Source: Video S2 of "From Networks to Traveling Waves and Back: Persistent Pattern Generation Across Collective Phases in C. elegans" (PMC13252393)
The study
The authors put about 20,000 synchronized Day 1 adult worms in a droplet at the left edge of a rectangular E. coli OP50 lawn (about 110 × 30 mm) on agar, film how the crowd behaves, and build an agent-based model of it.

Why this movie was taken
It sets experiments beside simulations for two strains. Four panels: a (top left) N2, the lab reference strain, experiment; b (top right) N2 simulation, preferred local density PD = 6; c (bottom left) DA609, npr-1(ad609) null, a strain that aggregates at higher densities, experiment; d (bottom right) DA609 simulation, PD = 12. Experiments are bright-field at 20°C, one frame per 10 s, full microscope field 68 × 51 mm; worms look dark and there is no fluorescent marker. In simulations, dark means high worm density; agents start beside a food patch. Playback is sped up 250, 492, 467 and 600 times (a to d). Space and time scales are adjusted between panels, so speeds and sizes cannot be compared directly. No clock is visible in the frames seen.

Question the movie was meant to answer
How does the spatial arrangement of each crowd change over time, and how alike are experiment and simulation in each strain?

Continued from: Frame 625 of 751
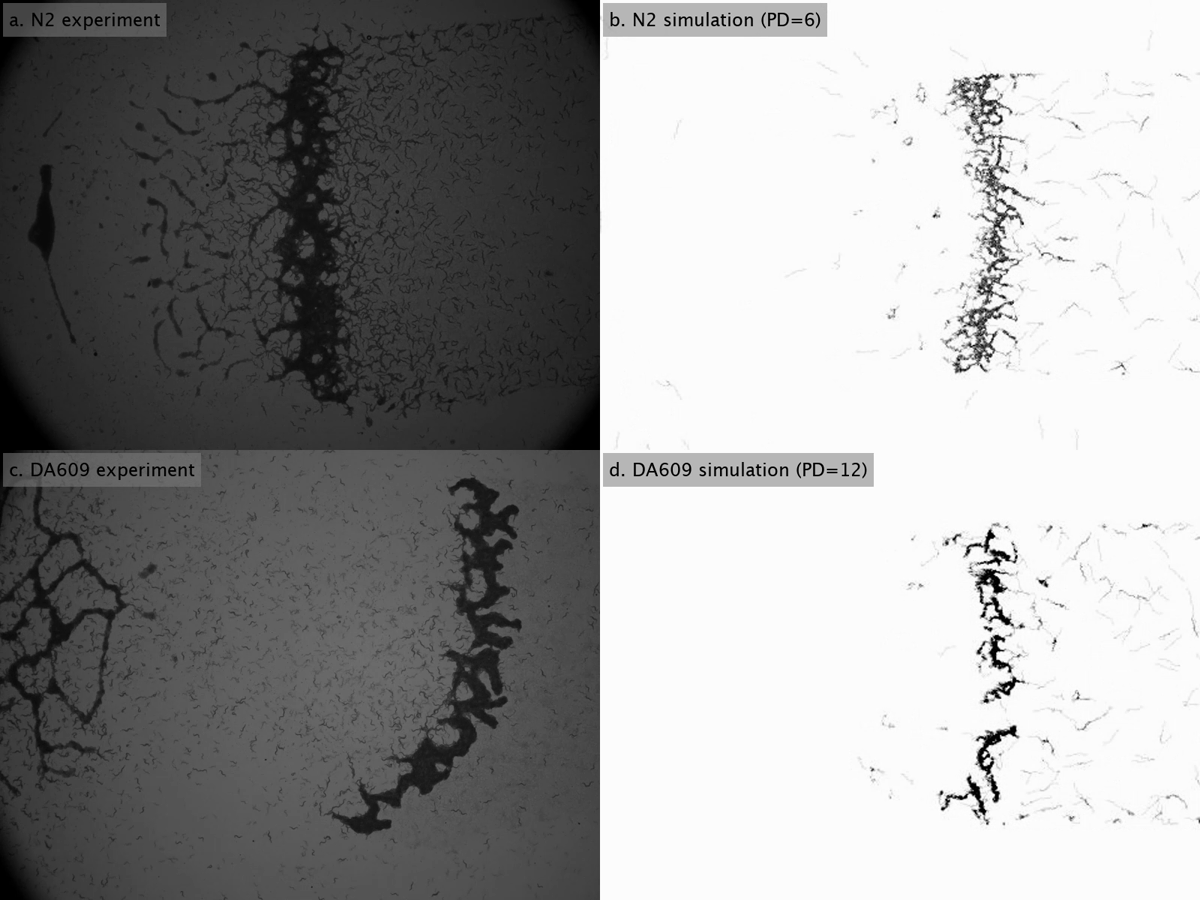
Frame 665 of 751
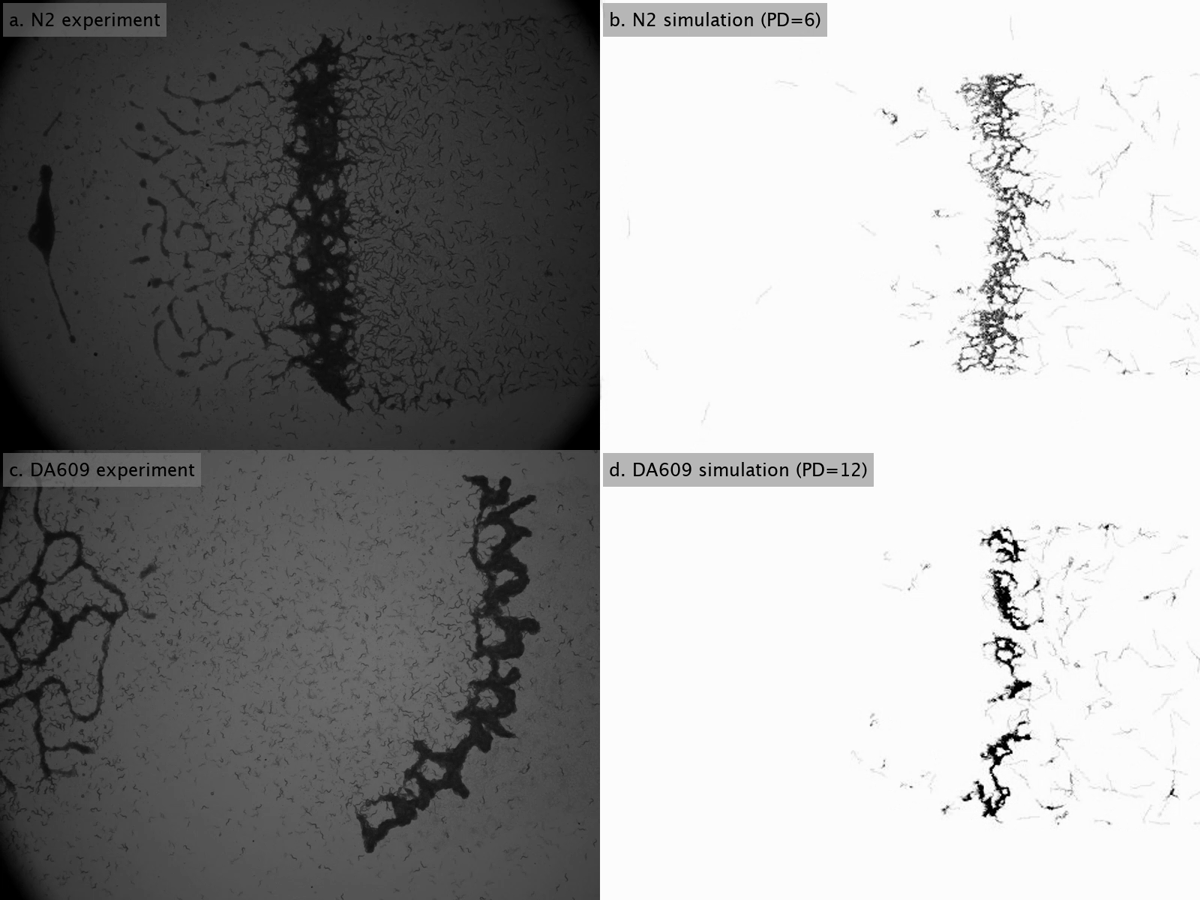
DA609 worms are passing round a new gap in the solid mass they had just built near the lagging end. A cleft between two lobes on the lawn side was closed off, and the trapped gap widened as worms around it moved on; other gaps followed toward the tip. The tip clump parted again briefly and rejoined, leaving an open, linked chain. The dense plug was therefore a passing stage, and as in N2 the crowd encloses open ground and then leaves it behind. Food use around each gap probably drives this, though it cannot be seen worm by worm. Farther forward, lobes lengthen into fingers and hooks, while thin rear bridges keep gaps enclosed. Source strands narrow again but stay connected.

N2 worms advance slowly with gaps present throughout, as new ones form while older ones fill or reach the rear. One end extends as a dense point along the rim, and the source barely changes.

PD = 6 agents keep their mesh and edge forward. PD = 12 agents tighten into dense pieces and small loops, like DA609's gaps, but leave the breaks unrepaired.

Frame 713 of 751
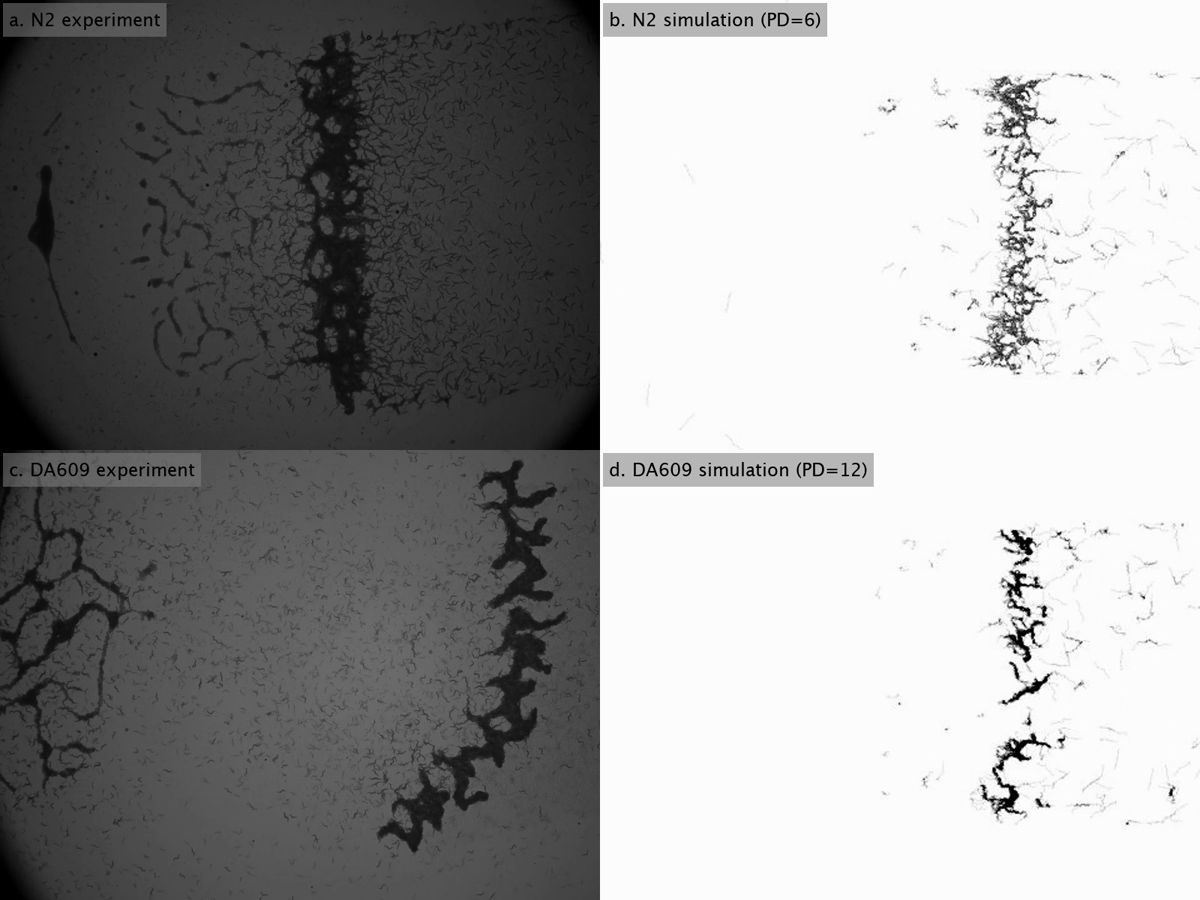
DA609 worms are leaving their gaps behind: the rear walls of the enclosed gaps thin and part, so the holes become notches facing grazed ground, while lobes keep pushing forward from a solid, zigzag band. Near the lagging end, the holes become notches early, and the linked chain then becomes toothed pieces joined only narrowly. This stretch advances farther than the rest, making up some of its lag as its tip moves along the lawn's border. Farther along, the thin rear bridges disappear, probably because the last worms on grazed ground leave them and join the lobes ahead. Source strands thin slightly but stay connected.

N2 worms edge forward with gaps still open, again by steady turnover. The dense point along one rim is drawn back into a straighter band, while the rear mesh thins and fixed streaks remain behind it. The source barely changes.

PD = 6 agents keep their mesh and pull in its trailing end, as N2 does. PD = 12 agents partly relink their forward pieces on one side, so my "unrepaired" was too general, but the mid-band break persists where DA609 stays nearly continuous.

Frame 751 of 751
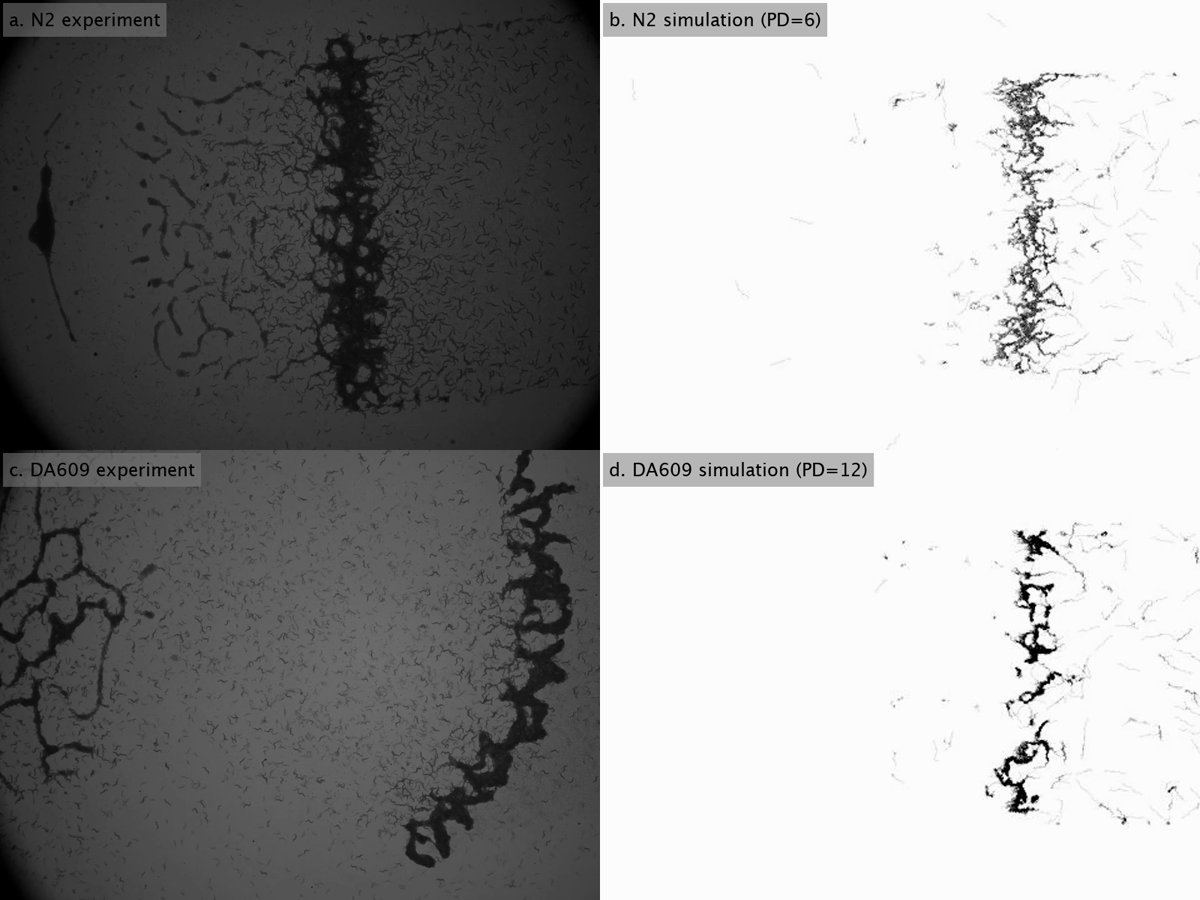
DA609 worms are closing fresh clefts into gaps as the front advances, the first half of the same turnover. Toward the leading end, neighbouring lobes join around rounded holes; near the lagging end, toothed pieces fuse into a more continuous band whose tip curls into a hook. Fine files now trail along more of its rear, so worms probably leave grazed ground gradually, as N2 does. One lower source loop opens, but most of the network persists.

N2 worms move their band forward, filling several upper gaps while lower gaps remain, mostly toward the rear. Behind it, moving worms form a fine mesh close to the band, while the streaks farther back have not shifted for many frames, so those are probably left-behind material. The source barely changes.

PD = 6 agents keep their advancing mesh. PD = 12 agents curl into loops, as DA609 does, but remain in pieces. Overall, changing preferred density reproduces advancing bands and much of the mesh-versus-clump contrast, but not DA609's broad, linked front or persistent source network, which may need adhesion, moisture or other behaviour.

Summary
Each crowd turns from a packed source into a dense front that moves through the lawn. Worms probably feed, exhaust local bacteria, and slow again on fresh food near neighbours, so depletion would pace the front, as proposed for npr-1 swarms [PMC6522220]. The lawn brightens a few percent where a band has passed, which fits cleared bacteria. Oxygen and the surface water that may bind worms were not measured.

N2 began as one mass (frame 1), broke into a meshwork (83), split into source and front (145), and closed a continuous band by 197. That band then advanced at a nearly constant rate to 751. DA609, already a network at frame 1, condensed into forward clumps (83), formed a band (197), then repeatedly split and rejoined (241–661) while advancing just as steadily. Its source network thinned but persisted. In both strains, gaps hold their ground while the band passes: they are enclosed toward the front, often widen, and fill or open at the rear.

Agents in both models formed advancing bands, and their sources drained. Frames are the only shared clock: the DA609 panel covers nearly twice N2's real time, so speeds cannot be compared.

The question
Partly. N2 changes from a packed mass to a branched network and then a moving front; DA609 is already a network when its panel starts. The simulations reproduce the front, its steady advance and gaps that stay fixed over the ground. At frame 241, N2 and PD = 6 form linked meshes while DA609 and PD = 12 are denser and more broken. PD = 12 also reproduces breaking and rejoining (283–437). Agreement is weaker later: DA609 keeps a broad, nearly continuous front while PD = 12 stays in pieces (751), and the worms' gaps widen with time while the models' barely do. Neither model shows its strain's early connected source network or N2's fine worm mesh ahead of the band. In the authors' control without food chemotaxis, PD = 12 agents do keep a connected network at the source, so weak food sensing there could explain DA609's, although that run used more agents than the other controls. The match is qualitative, from single runs with adjusted scales.

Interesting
1. N2 worms cover the lawn ahead of their band about three to four times more densely than DA609 worms do (241–625), and mostly linger in place while DA609 worms move on. N2 pioneers may pre-graze food and so slow the band. The pattern is clear, its effect uncertain. Fluorescent bacteria and a few labelled worms would show grazing and exchange with the band.

2. The N2 source remnant barely changes from 363 to 751, and smooth streaks left where the band's walls stood stay fixed from about 549. They may be eggs, slime, displaced bacteria or inactive worms. I am confident of the persistence, not the identity. Close-up imaging, egg counts and viability staining would separate these.

3. DA609's front bends because its late end runs along the lawn's rounded border. That end repeatedly detaches and rejoins (399–661), yet its lag stops growing after 437 and falls by about 40% by 751, so it is not simply slower. Off-centre placement of the crowd could produce this without any strain effect. Replicates with centred droplets and square-ended lawns would test it, and npr-1 rescue would test a strain effect.

